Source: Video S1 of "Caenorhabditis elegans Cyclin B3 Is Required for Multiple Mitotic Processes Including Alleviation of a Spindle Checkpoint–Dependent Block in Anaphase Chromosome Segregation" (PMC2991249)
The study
The authors deplete the cell cycle regulator CYB-3 by feeding worms bacteria that express double-stranded RNA, then film fertilized oocytes and early embryos to see what CYB-3 does in meiosis and mitosis.

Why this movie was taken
It is the control for the meiosis films. It follows a fertilized oocyte from an OD57 hermaphrodite fed control RNAi (empty L4440 vector), so CYB-3 is not depleted. Red is mCherry::histone H2B (chromosomes); green is GFP::alpha-tubulin (microtubules, including spindles). It is a single panel, a red and green composite from a spinning disk confocal (60x lens, 1 µm Z-sections). Frames are 30 s apart; the printed clock runs from about 72 s to 1392 s (about 22 min). The label also reads Z = 45.00. There is no scale bar, and no structures are labelled. Other nuclei and cells are visible besides the oocyte; the paper does not say which object is the filmed oocyte.

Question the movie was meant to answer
How do the chromosomes and microtubules of a fertilized control oocyte behave over time during the meiotic divisions?

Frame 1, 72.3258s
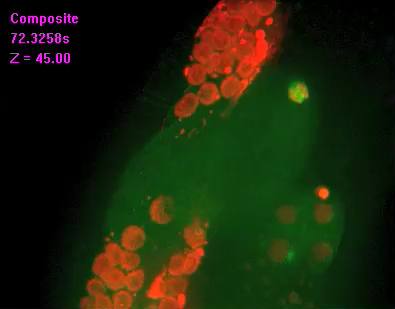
The system is the germline and uterus of a living *C. elegans* hermaphrodite, where germ cells become oocytes, are fertilized, and finish meiosis as newly formed embryos. Oocytes normally pause in prophase I until sperm signals trigger maturation. The nuclear envelope then breaks down and microtubules gather around six paired chromosomes (bivalents), forming a small spindle without centrosomes. Two rounds of segregation at the cortex each discard one chromosome set into a polar body, and the remaining maternal set joins the sperm's. This control, with CYB-3 present, sets the normal pattern and timing of those steps.

Several stages are present now. Crowded germ nuclei, filled with mCherry::histone, still have intact round outlines, as expected of meiotic prophase. The probable filmed oocyte is the large cell whose cytoplasm carries diffuse GFP::tubulin: near one edge, a short, round spindle holds chromatin that already looks two-lobed. That suggests a meiosis I spindle that is fully built and close to anaphase, though no clear poles are visible and one frame cannot fix the stage. Nearby lies an older, multicellular embryo. Four pale, round interphase nuclei happen to lie in this plane; they are small and set only about one-sixth of an egg length apart, much too close for a four-cell embryo, so further cells probably lie above and below. The bright, condensed chromatin at its margin is probably a polar body, the product of completed meiosis.

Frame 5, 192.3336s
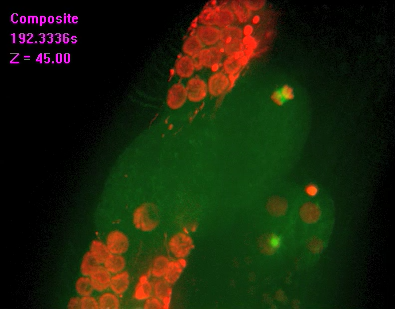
The oocyte has entered anaphase, most likely of meiosis I because no polar body is visible beside this spindle. Its histone-marked chromatin splits into two sets, just resolved at about 102 s and clearly apart by 132–162 s, one facing the nearby cortex and the other the cell interior. Separase presumably cut the cohesin holding homologs together.

GFP::tubulin now concentrates between the sets, with no strong signal beyond them. In other *C. elegans* oocyte studies, microtubules between the chromosomes push them apart and the spindle poles are dispensable (PMC5684144), which fits this arrangement. At 192 s the sets look closer together than at 162 s; the spindle is probably tilting in depth, since chromosomes are not expected to reverse, and no polar body has formed.

In the older embryo, a tubulin focus beside one nucleus brightens strongly while that nucleus starts to look mottled. A centrosome is probably recruiting microtubules as the cell enters mitosis, though focus drift could contribute; its three neighbours in this plane stay round.

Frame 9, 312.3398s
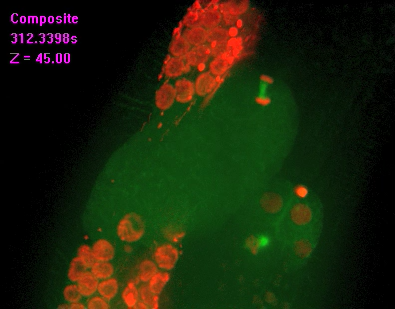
The oocyte has moved from early to late anaphase I: its spindle elongates, carrying one homolog set to the nearby cortex and leaving the other deeper inside. The sets are about twice as far apart by 252 s as when first resolved, and the distance then levels off to 312 s. The spindle axis swings by about 40° between 162 and 222 s, so the apparent pause and rapid catch-up around 192 s probably reflect tilt in depth more than a change in separation speed.

GFP::tubulin clears from the chromatin and becomes a column between the sets, still without visible asters beyond them. Microtubule growth and sliding in this column probably push the chromosomes apart, as in other *C. elegans* oocytes. By 312 s the column has thinned and each histone-marked set is a compact plate. Midzone bundling or early cytokinetic constriction could narrow it; no membrane is visible, and no polar body has separated.

In the older embryo, the nucleus beside the tubulin focus loses its round outline and becomes an irregular chromatin patch, as expected on entry into mitosis. The other three nuclei in this plane stay round, so these cells are out of phase.

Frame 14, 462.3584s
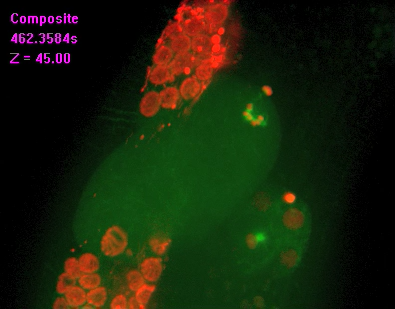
The oocyte finishes dividing its homologs and goes straight into building a meiosis II spindle. From 342 to 372 s the midzone column pinches and thins, and by 402 s GFP::tubulin is concentrated mainly beside the inner chromosome set. The outer set stays compact at the cortex, the probable first polar body. A faint tubulin strand still reaches toward it at 462 s, and no membrane is visible to prove separation.

The inner set then loosens quickly: at 432 s microtubules splay from it, and by 462 s it is an arc of about five or six bodies laced with tubulin, close to the six chromosomes expected. They stay condensed, with no round nucleus re-forming. Probably renewed CDK activity drives microtubule growth around the chromatin without centrosomes; no poles are visible yet.

In the older embryo, the single mitotic cell appears to pass through division: its irregular chromatin almost disappears from view at 342 s, returns by 372–402 s as a small, bright, condensed body against the tubulin focus, and rounds into a smooth oval by 462 s. That sequence suggests one daughter set drawn to its centrosome in anaphase and telophase, with the sister set probably outside this plane.

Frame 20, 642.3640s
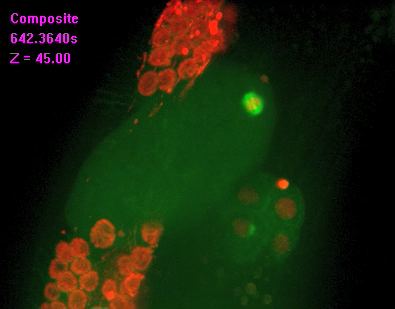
The oocyte assembles its meiosis II spindle within about a minute or two, then mainly reshapes it. Between 462 and 522 s the arc of chromosomes gathers into a cluster as GFP::tubulin fills in among and around them. By 552–612 s a dense oval surrounds the chromatin, without astral arrays. Probably microtubules nucleated near chromatin are sorted by motors into a bipolar structure, as in other acentrosomal oocyte spindles, while chromosomes congress.

At 642 s the spindle looks slightly shorter and rounder, its chromatin in closely spaced bars. This could be pre-anaphase shortening or rotation, or a change in viewing angle; no clear separation of sister chromatids is visible. The tubulin strand to the probable first polar body fades from about 492 s, supporting separation, while that body's later dimming may be focus drift.

In the older embryo, the small oval nucleus slowly pales and widens as its tubulin focus shrinks. Its chromatin is probably decondensing into an interphase nucleus as the centrosome sheds microtubules after mitosis, though the sister nucleus has not come into view.

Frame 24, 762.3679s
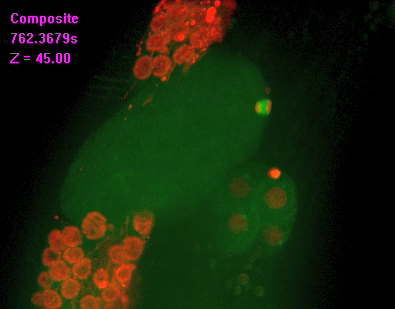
The oocyte has entered anaphase II: sister chromatids now separate, one set against the cortex and the other facing the cytoplasm. The spindle first shortens, from clearly oval at 612 s to nearly round by 672–702 s, and moves against the cortex by about 732 s. At 672 s the chromatin bars, probably paired sisters, already point end-on at the nearby cortex; by 702 s each rank has split along that line, and by 732 s there are two plates parallel to the cortex. The spindle had therefore probably turned end-on by 672 s, before the sisters parted. Shortening and rotation before anaphase are usual in *C. elegans* oocytes, and rotation depends on dynein (PMC8963883), though a tilt in depth could contribute here.

The sets are first clearly resolved at 732 s, about ten minutes after anaphase I began. By 762 s GFP::tubulin has cleared from their outer sides and concentrates between them, repeating the anaphase I arrangement; separase has presumably cut the remaining sister cohesion. The probable first polar body stays just outside this site, and no second one has separated.

In the older embryo, the tubulin focus beside the recently divided nucleus fades and all four nuclei in this plane are round, consistent with interphase.

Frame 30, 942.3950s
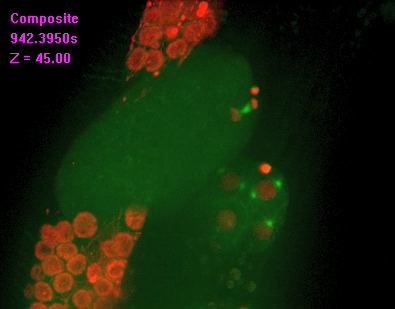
The oocyte moves through late anaphase II, carrying one sister chromatid set outward and leaving the other deeper in the cytoplasm. The distance between the sets doubles from about 792 to 912 s, then grows more slowly. GFP::tubulin forms a lengthening column between them, so microtubule growth and sliding there probably push again as in anaphase I. The axis tilts at 882 s as the outer set stays beside the probable first polar body.

By 942 s the column tapers toward the inner set and brightens nearer the outer one, probably as a contracting ring gathers midzone microtubules. The outer set is becoming the second polar body, but its separation is not visible. The inner set turns dimmer and lobed from 912 s, perhaps starting to decondense into the maternal pronucleus, though tilt or focus could contribute.

In the older embryo, tubulin foci appear from about 792–822 s and brighten; two flank the nucleus nearest the polar body. Centrosomes are probably maturating before mitosis, while nuclei remain round. The nucleus that recently finished mitosis lacks such foci.

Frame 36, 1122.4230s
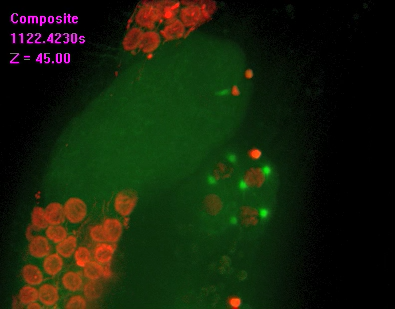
The oocyte is finishing meiosis II: its midzone microtubules are being dismantled while the retained maternal chromatin fades from view. From 972 to 1032 s the inner histone-marked set loses its lobed outline and becomes a pale, rounded disc; only a trace remains at about 1062 s and it is essentially gone by 1122 s. It is probably decondensing toward a maternal pronucleus, which dilutes its H2B signal, but its total signal also drops, so it probably leaves this plane as well, and no nuclear envelope can be seen. The outer set stays compact, as expected of a second polar body, and by 1122 s has moved away from the first. GFP::tubulin thins from a tapered column into a short strand still pointing inward at 1122 s, resembling a midbody remnant, although abscission is not visible.

The older embryo confirms that the earlier foci marked centrosomes preparing for mitosis. Three nuclei now lie between paired, brighter foci, and their chromatin turns clumpy from about 1062 s as chromosomes condense. The fourth stays smooth and without an obvious pair; it is the nucleus that came out of mitosis earlier in this movie, so it is probably still early in its own cycle.

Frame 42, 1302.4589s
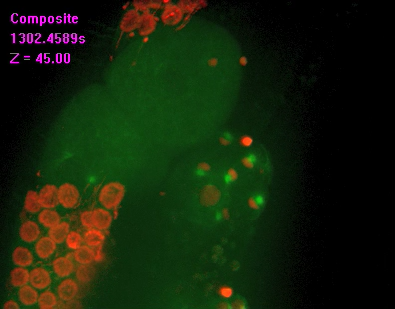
The oocyte has become a one-cell embryo with a functioning paternal centrosome pair. At the end opposite the polar bodies, two GFP::tubulin foci are visible by 1212 s and grow fine arrays by 1272 s around a rounded, tubulin-poor area, probably the sperm pronucleus. In other work the sperm-derived centrosomes stay immature through meiosis, then recruit material and nucleate microtubules after meiosis II (PMC6584329). A side indentation, slight at 1242 s, deepens by 1302 s into a waist, probably the actomyosin-driven pseudocleavage furrow that accompanies polarity establishment, though squeezing by the uterus could contribute. The midbody-like strand fades, and the second polar body now lies over the cytoplasm, farther from the first. That fits the known mobility of the second polar body in the layer around the embryo, while the first is fixed in the eggshell (PMC5603424). The maternal pronucleus remains unseen.

In the older embryo, three cells progress from metaphase plates to anaphase. Two separate their chromosomes by about 1242–1272 s; the cell nearest the polar body follows by 1302 s. Each set faces a centrosome, unlike the meiotic spindles. The fourth nucleus stays round and enlarges, as expected of a cell still in interphase.

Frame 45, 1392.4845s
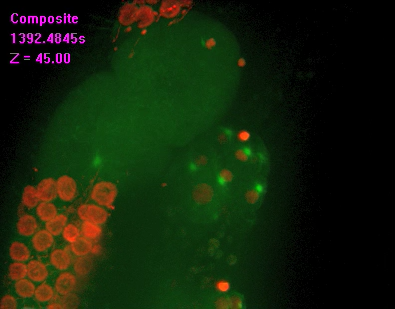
The new embryo continues converting sperm centrosomes into microtubule-organizing centres. Both GFP::tubulin foci strengthen by 1332 s. One then fades, probably as it leaves focus, while the other grows and moves inward from the end opposite the polar bodies. Recruitment of pericentriolar material probably drives that growth, with the centrosome perhaps moving with the sperm pronucleus, but neither pronucleus can be identified. The waist persists but softens, as expected if pseudocleavage relaxes, although uterine squeezing could still shape it.

The second polar body's chromatin stays compact and moves farther from the first. Tubulin reappears beside it at 1362 s, so the earlier fading of the midbody-like strand may have been partly focus, and abscission remains unproven.

In the older embryo, three cells pass from anaphase into telophase: the daughter chromatin sets become rounder and paler as they decondense, each still beside a centrosome. Without a membrane marker it is unclear whether cytokinesis is complete. The fourth nucleus remains large and undivided, about 17 minutes after its own mitosis, so its cycle is out of step with these neighbours.

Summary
The fertilized oocyte builds spindles without centrosomes, discards one chromosome set at the cortex in each meiotic division, then becomes an embryo that uses sperm-derived centrosomes. At 72 s, a short, round meiosis I spindle holds two-lobed chromatin. The homolog sets are resolved from about 102 s and reach twice that distance by about 252 s, with microtubules concentrated between them. The outer set becomes the probable first polar body. The inner set stays condensed and acquires a new spindle between about 432 and 552 s. This shortens, apparently turns end-on to the cortex by 672 s, and its sister sets are clearly apart at 732 s; a second outer set becomes the probable second polar body. The retained maternal set rounds, pales and is nearly lost from view by about 1062 s. Probable paternal centrosomes appear by 1212 s, and a probable pseudocleavage furrow deepens by 1302 s, then softens. In the neighbouring older, multicellular embryo, one cell appears to divide at about 342–402 s; three others divide between centrosomes at about 1242–1302 s while it stays in interphase.

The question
The movie answers it clearly for segregation and partly for the whole of meiosis. Control chromosomes separate twice, about ten minutes apart, without re-forming a round nucleus in between. Each time, tubulin clears from the chromatin and concentrates between the separating sets, forming a column that later thins. The 102–312 s frames show anaphase I, 402–642 s spindle rebuilding, and 702–942 s anaphase II. Sister chromatids therefore do separate when CYB-3 is present. The movie starts too late for fertilization or meiosis I spindle assembly, has no membrane marker to prove polar body abscission, and shows the maternal set only as a fading, rounded disc, never as a clear pronucleus. It follows one oocyte, so its timings have no measured spread, and CYB-3's role requires the depletion films.

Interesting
First, tubulin remains beside the second polar body at 1122 s and again at 1362–1392 s, as that body moves away from the first. The second polar body is known to be mobile around the embryo while the first is fixed in the eggshell (PMC5603424), so a midbody remnant may travel with it. I am moderately sure of the association but not of its identity; a membrane marker with a midbody protein such as ZEN-4 would test it.

Second, strong centrosomal microtubule arrays appear only after the meiotic spindle is largely dismantled. This agrees with other work in which sperm centrosomes stay immature until meiosis ends (PMC6584329). The order is fairly clear here, but the centrosomes could have been out of focus earlier; tagged SPD-5 and γ-tubulin with full depth imaging would settle it.

Third, the older embryo's cells divide out of phase: one divides about 15 minutes before three neighbours in the same plane and then stays in interphase through their mitoses. Its nuclei are too small and too closely packed for a four-cell embryo, so this may reflect a lineage with its own cycle timing. I am fairly sure of the asynchrony but cannot name the cells, because only one plane is shown; lineage tracing through the full depth would tell.

